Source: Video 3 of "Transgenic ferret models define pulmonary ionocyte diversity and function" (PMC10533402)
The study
The authors make genetically modified ferrets to study pulmonary ionocytes, rare airway epithelial cells rich in the anion channel CFTR, and test what these cells do in airway ion and fluid transport.

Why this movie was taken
It is part of single-cell tests of anion movement through ionocytes. Ferret tracheal basal cells carrying FOXI1-CreERT2 and a Cre-activated YFP halide sensor (H148Q/I152L) were grown into an epithelium at an air-liquid interface; hydroxytamoxifen turned the sensor on in ionocytes. The cell is wild type for CFTR. Yellow is the YFP sensor, whose fluorescence is dimmed by iodide inside the cell relative to chloride. The basal side sits in chloride buffer; after a baseline, a small volume of iodide buffer with forskolin and IBMX (to stimulate CFTR) is added to the apical side. An on-screen label reads "Apically challenged with I- buffer". Live confocal imaging, single panel. Scale bar 33 µm. Frame interval and total time are not stated.

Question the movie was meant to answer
Does the YFP signal of a wild-type ionocyte change when iodide buffer is added apically, and if so how?

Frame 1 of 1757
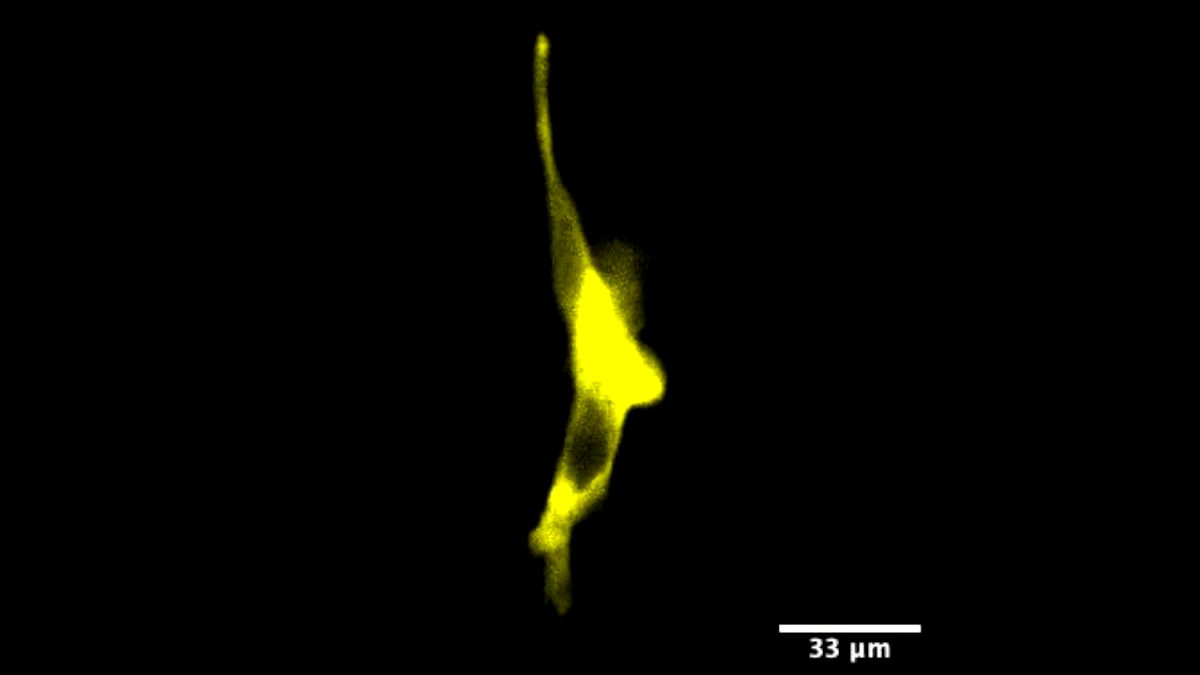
A single ferret airway ionocyte fills the view, lit because its FOXI1-driven Cre has switched on the halide-sensing YFP; neighbouring epithelial cells are presumably present but carry no sensor. The ionocyte has a thick body and a slender process, spanning roughly 135 µm in all if this is one cell; the faint lobe beside the body could be an out-of-focus part of it or a second cell. The dim oval region may be the nucleus or a large vacuole, which this marker alone cannot settle.

Ionocytes are rich in CFTR, a channel that conducts chloride and also iodide. Forskolin raises cAMP and IBMX slows its breakdown, so protein kinase A should phosphorylate CFTR and favour its opening. With iodide outside the apical membrane and chloride on the basal side, iodide can then enter down its gradient, bind the YFP and dim it. The test is therefore whether a wild-type ionocyte lets apical iodide in, and how fast.

The cell now appears to be at baseline: the challenge label is absent and the sensor shines strongly, as expected in a chloride-filled cytoplasm. Differences between regions probably reflect thickness and focus more than halide, and the saturated body could hide early quenching that the thinner processes would reveal.

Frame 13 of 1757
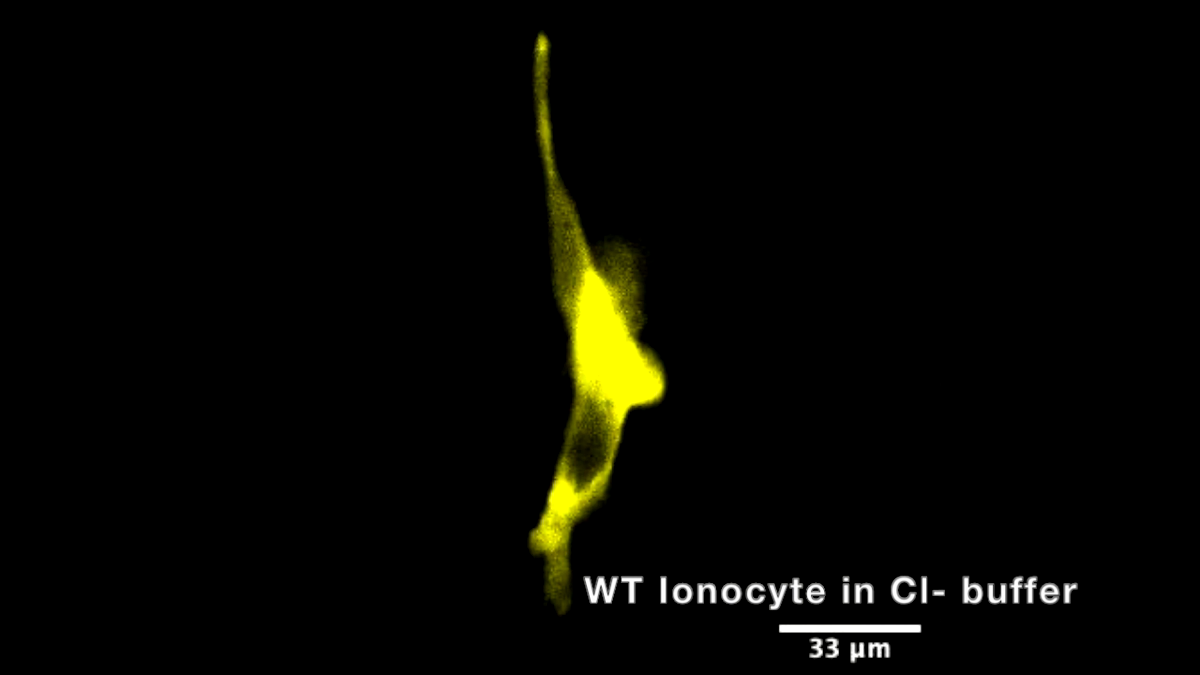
The ionocyte is resting in chloride buffer, which the new label confirms, so the earlier baseline reading holds. The YFP sensor stays about equally bright in the unsaturated parts of the cell, the slender process and the rim around the dim oval, with only pixel-level flicker, and the cell keeps its shape. This gives no sign of quenching, as expected with no iodide yet outside the cell. Chloride may still be crossing the membrane through channels and transporters, but balanced exchange would leave the sensor unchanged.

The interval is only a dozen frames of unknown duration, so it shows neither slow bleaching nor slow drift. It does set the reference for the iodide challenge, and the thin process is the better place to look for the first dimming, because the body is saturated.

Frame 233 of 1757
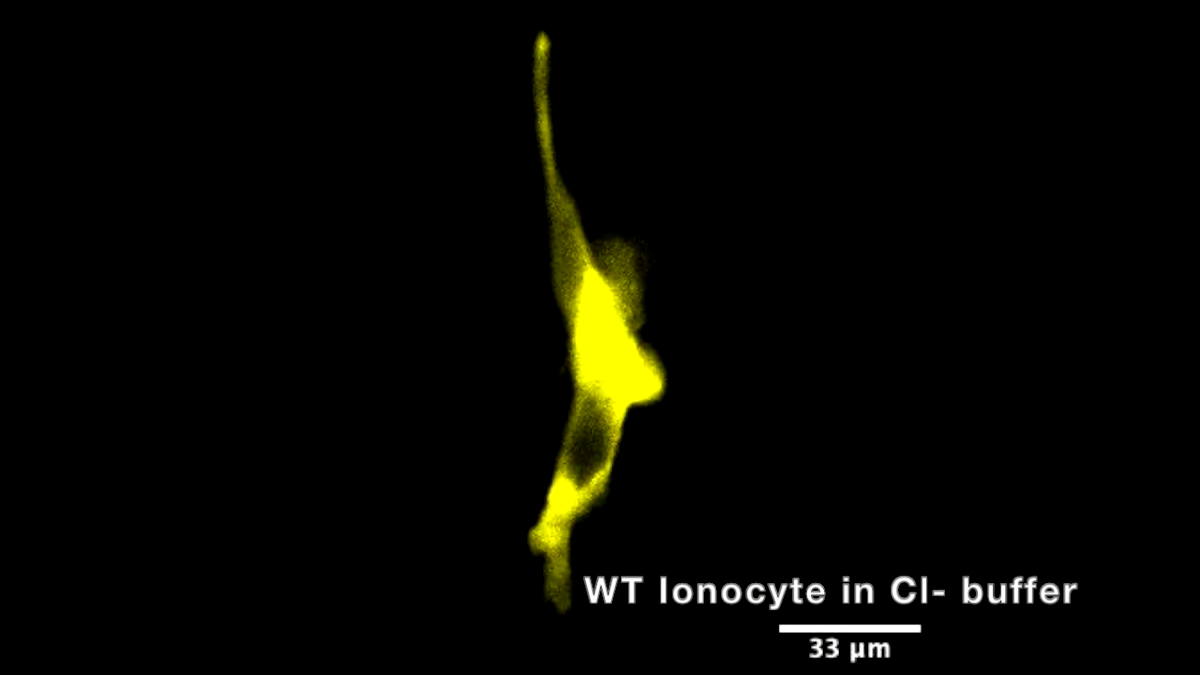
The ionocyte is still at rest in chloride buffer. Over about 220 frames, the YFP sensor shows no sustained dimming in the slender process, the lower end or the rim around the dim oval, and the cell neither swells, shrinks nor retracts. Steady signal in these unsaturated parts suggests that cytoplasmic halide and pH, which also affects this sensor, are holding roughly constant. It cannot show whether CFTR is closed, because chloride could cross in both directions without any net change.

This longer stretch supplies what the earlier dozen frames could not: bleaching is too small to see at this imaging rate. The optical section is not perfectly fixed, however. The cell shifts by about half a micrometre and the faint lobe beside the body brightens by roughly 15%, while the process stays level. A change confined to one part of a continuous cytoplasm fits a slow drift in focus, or a slight movement of the lobe, better than a change in halide. A clear, cell-wide drop after the apical challenge would therefore be hard to blame on bleaching, and would point to iodide entry.

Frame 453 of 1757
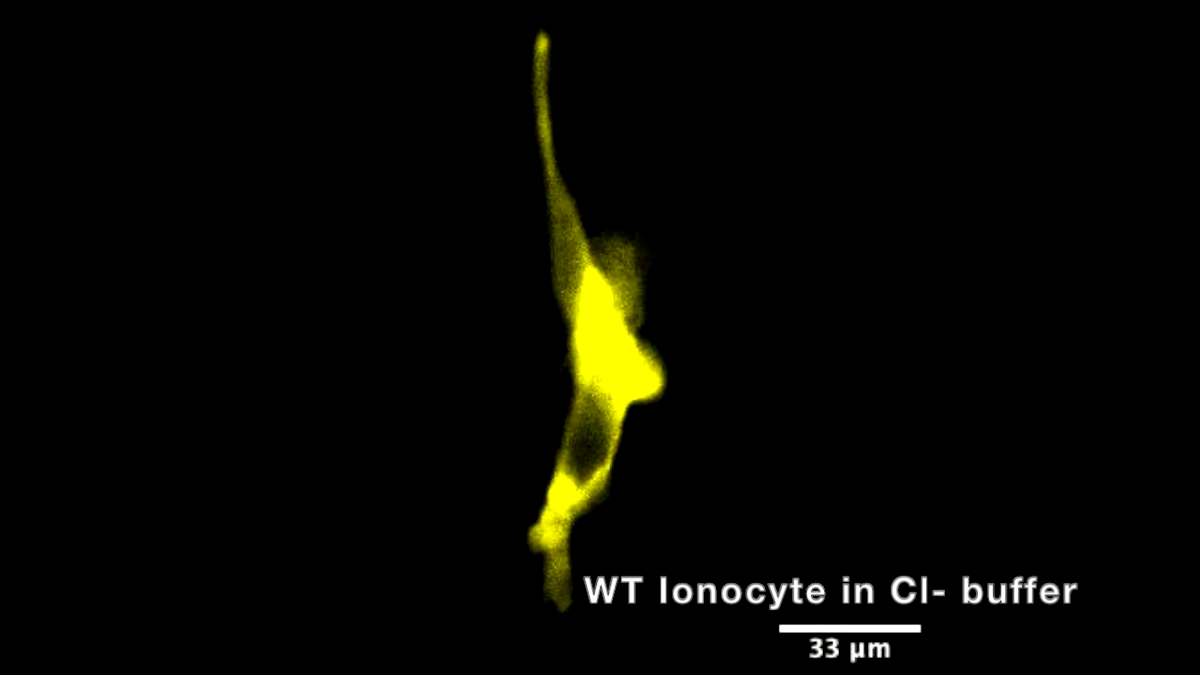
The ionocyte is still resting in chloride buffer, and its anion balance shows no visible change. Through another 220 frames, the YFP sensor stays about equally bright in the slender process, the far end and the rim around the dim oval, and the cell keeps its shape. Any chloride taken up, probably by basolateral transporters or exchangers, must therefore be roughly matched by chloride leaving, or both fluxes are small; the sensor cannot tell these apart, and the saturated body could hide a modest change.

The faint lobe and the dim oval differ slightly at their edges, which fits a tiny shift of the epithelium or focus better than swelling or halide entry. With the baseline now spanning about a quarter of the movie, slow bleaching becomes a still weaker explanation for any abrupt dimming after iodide arrives.

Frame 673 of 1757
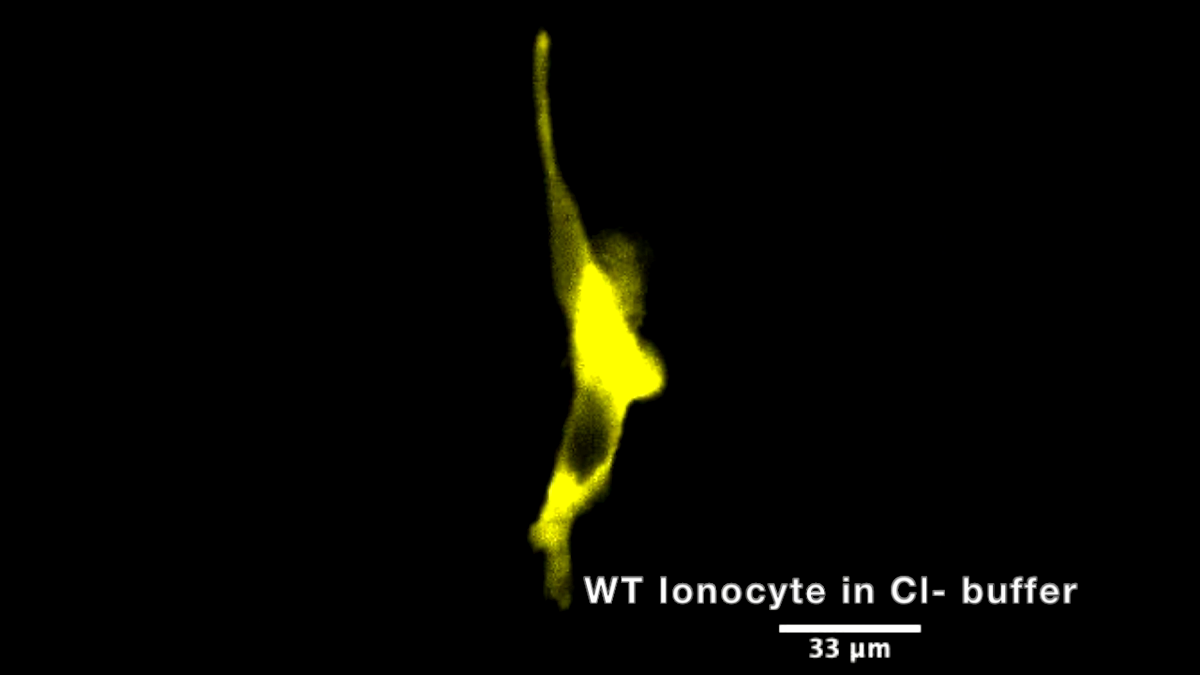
The ionocyte is still resting in chloride buffer, with no sustained change in its halide balance. The YFP sensor holds its level through this stretch in the slender process and the rim around the dim oval, and the cell keeps its volume and outline. Two parts drift in opposite directions: the knob toward the lower end loses about 5% of its signal while the faint lobe beside the body gains almost a tenth. Quenching or bleaching should dim the whole continuous cytoplasm together, so this again fits slow movement of the cell through the optical section. With the label still reading chloride buffer, iodide entry is not the expected cause.

The baseline now covers well over a third of the movie. Such steadiness suggests that the resting cell keeps cytoplasmic chloride and pH within a narrow range, although YFP alone cannot separate the two or say how active CFTR is before stimulation.

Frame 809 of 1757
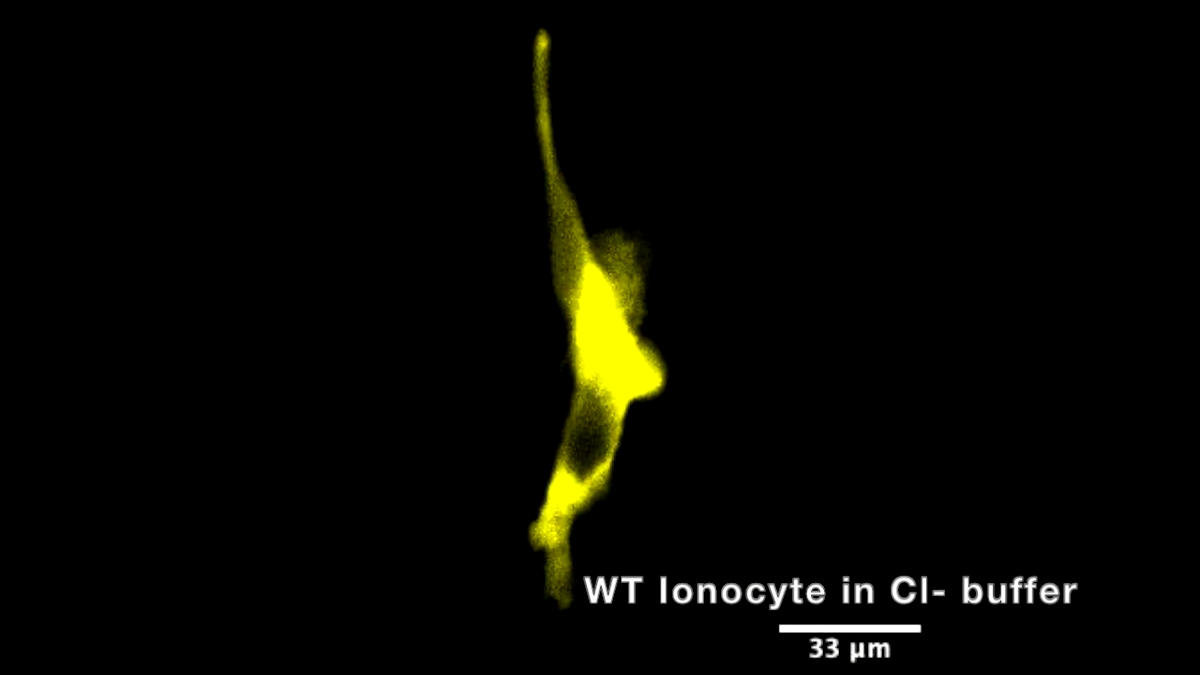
The ionocyte is still resting in chloride buffer, with no sign of quenching. Over these 136 frames the YFP sensor stays at its earlier level in the slender process and the rim around the dim oval. The knob toward the lower end continues its slow loss, by only a few per cent, while the faint lobe beside the body stays level or gains slightly, so slow movement through the optical section explains this better than bleaching. The cell also keeps its outline, with no sign of swelling or shrinkage.

Nearly half the movie has now passed without a cell-wide change in the sensor, so net halide content and pH are probably still steady. Because any slow loss from bleaching would be gradual, the speed of a drop after iodide arrives, as well as its size and spread through the cell, will help separate iodide entry from bleaching.

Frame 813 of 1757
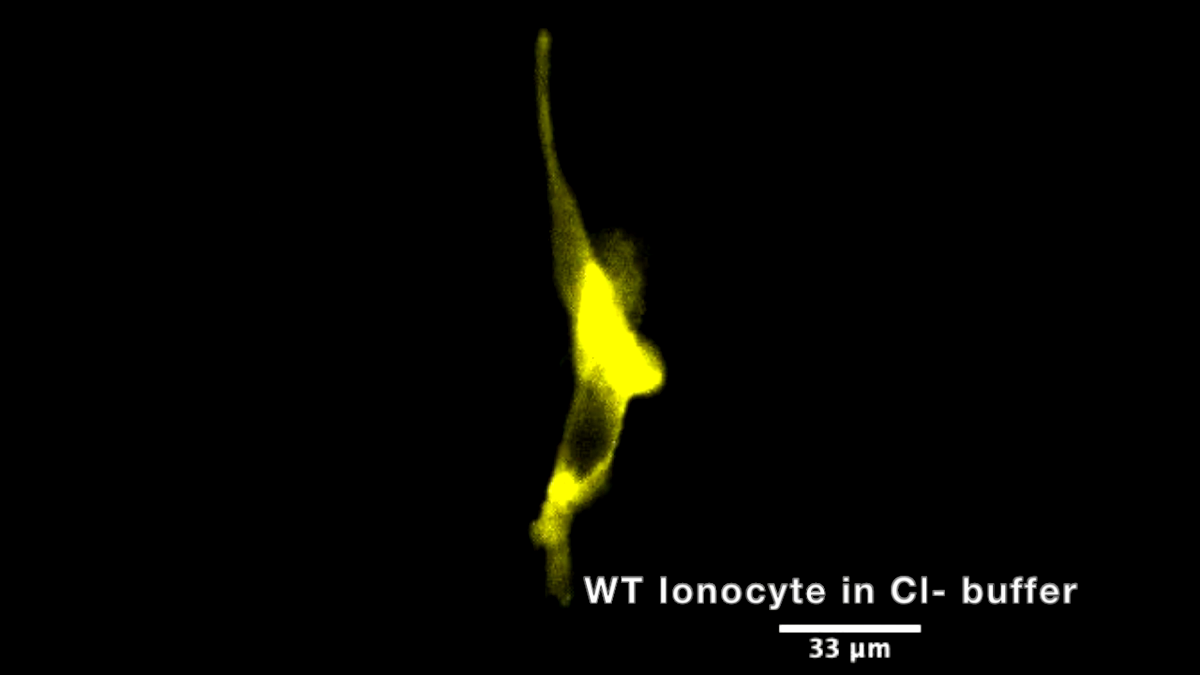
The ionocyte's sensor signal has just dropped across the whole cell, the first change to stand out from the long, steady baseline. The YFP loses a little under a quarter of its signal in a single step of no more than three frames, by nearly the same fraction in all but the faintest and the saturated parts, while the saturated area of the body shrinks and the bright patch below the dim oval contracts to a small spot. The cell's length and outline barely change, so retraction or gross swelling is unlikely. The drop is also too abrupt for bleaching.

The label still reads chloride buffer, and iodide quenching is not the best reading of this step. The whole cell jumps by about 0.6 µm at the same moment, as would happen if the tissue or focus shifted when fluid was added, or if two recordings were joined after a pause. The companion recordings make the same point: single-step drops of about 14% and 19% occur in a wild-type ionocyte given only chloride and in a CFTR-deficient ionocyte given iodide. Some early iodide entry during an unrecorded pause, or a fall in cytoplasmic pH, remains possible. Continued dimming would favour iodide entry, whereas recovery would favour a focus shift.

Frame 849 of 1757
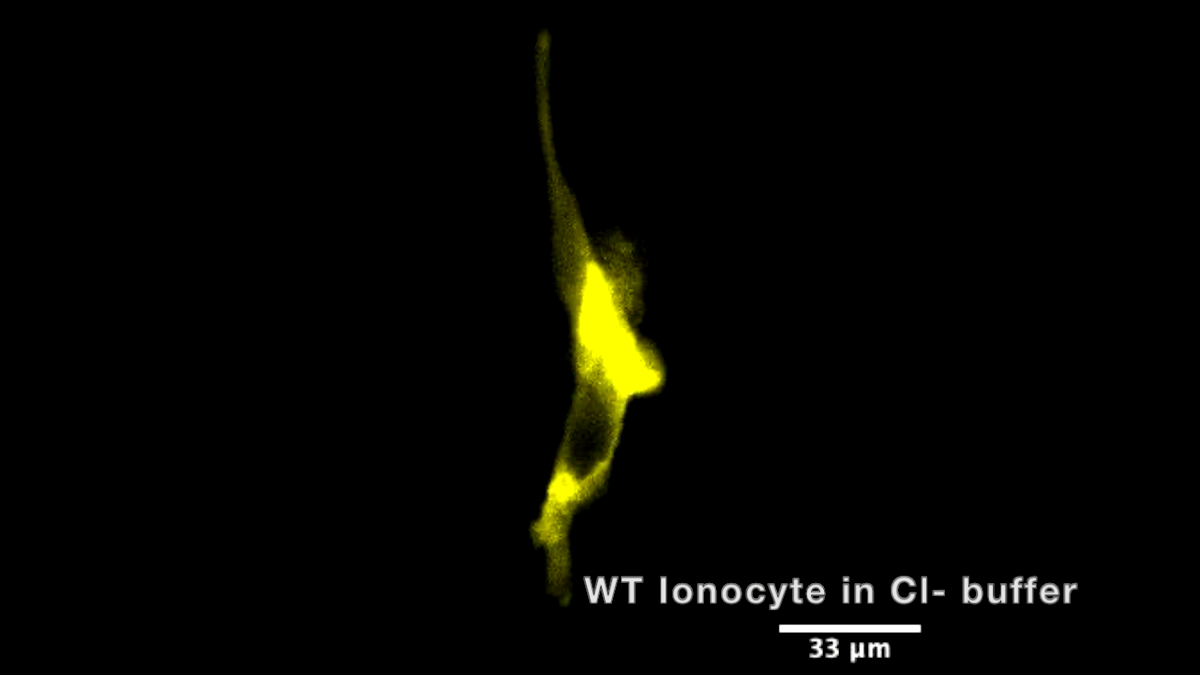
The ionocyte is losing sensor signal steadily rather than recovering, so its cytoplasmic halide or pH is probably now changing. After the abrupt drop the YFP keeps falling throughout these 36 frames, slightly faster toward the end. The slender process loses about 40% of the signal it had left after the step, its base and the lower end about a fifth, and the saturated areas of the body and of the spot below the dim oval shrink. The cell's outline stays fixed.

This continuing fall weakens a focus disturbance as the whole explanation: a lasting shift would leave the signal low but level. Dimming in widely separated parts fits iodide spreading through a continuous cytoplasm, probably entering through CFTR or other apical anion channels. The proportionally larger loss in the process may partly reflect its thinness and a display that cuts off faint signal. A fall in pH remains an alternative. The chloride label is only now about to fade, so it appears to lag the addition; if so, the abrupt step may mark roughly when fluid went on. The link to iodide is still provisional, because the challenge label has not appeared.

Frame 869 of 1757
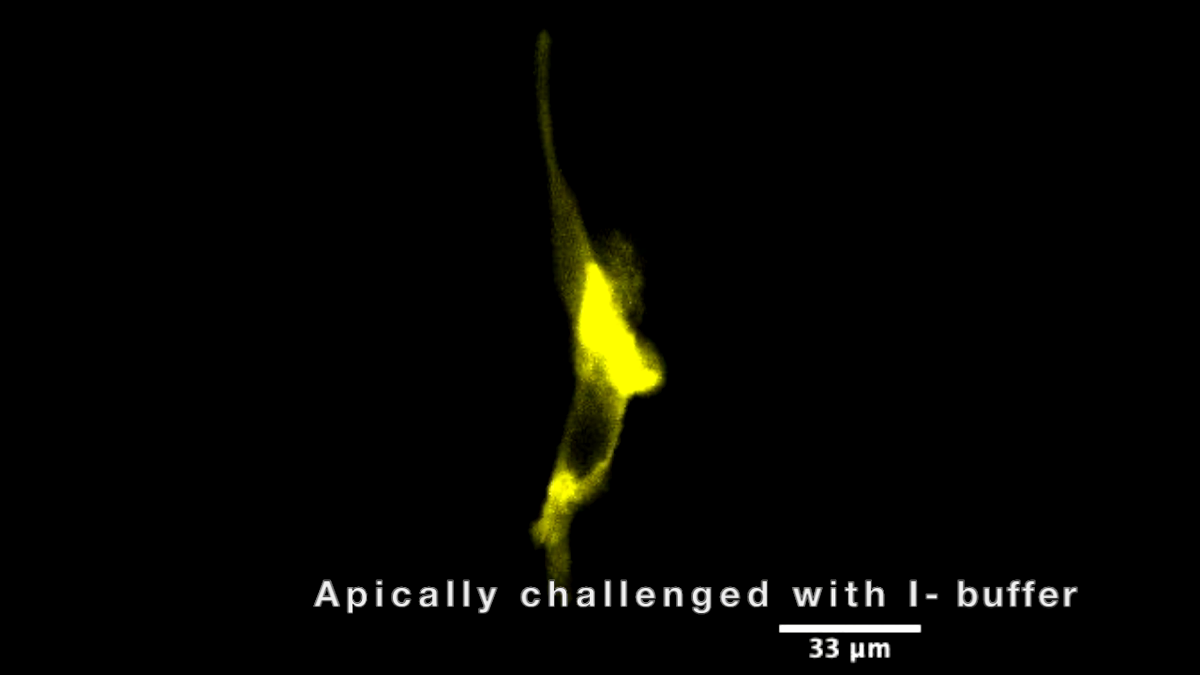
The ionocyte now faces iodide on its apical side, as the new challenge label states, and its sensor keeps dimming at the pace already under way. Over these 20 frames the YFP loses about a tenth of its remaining signal in the slender process, the faint lobe and both rims of the dim oval, the saturated area of the body shrinks by about as much, and the bright spot below the oval loses some of its core. The label's appearance brings neither a second drop nor a change of slope. The cell keeps its outline, so there is no visible swelling or shrinkage.

Iodide entry, if that is the cause, was therefore already in progress before the label came up. The decline began directly after the abrupt drop, about 50 frames earlier, and the label fades in as an editing overlay, so the drop is probably the better marker of when the apical fluid was added. Forskolin and IBMX still need time to raise cAMP and open CFTR, which may be why the loss is progressive rather than sudden. A sustained, deepening loss would support iodide entry.

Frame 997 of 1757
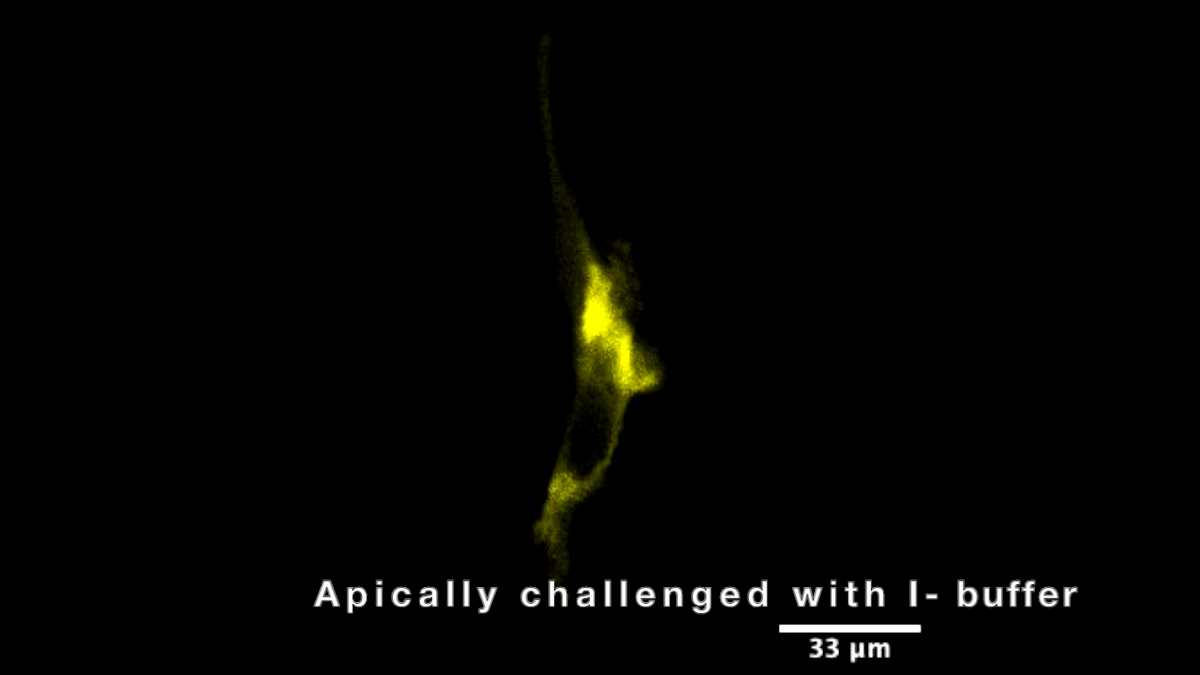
The ionocyte is now quenching its sensor steadily and throughout, the response expected if apical iodide is entering and replacing chloride in the cytoplasm. The YFP falls through most of these 128 frames, apparently more slowly toward the end. The slender process and side lobe become faint, the spot below the dim oval loses its saturated core, and the once-saturated body resolves into two brighter patches, probably just its thickest parts.

This sustained loss meets the test set earlier and makes a focus disturbance an unlikely main cause. The gradual course fits cAMP progressively opening CFTR while iodide accumulates, though slow mixing of the buffer could also set the pace. The cell keeps its position and general shape, so iodide entry is probably balanced largely by chloride leaving, perhaps partly through the basolateral chloride channels that ionocytes are known to express. The movie alone cannot assign the flux to CFTR, or exclude a contribution from falling pH.

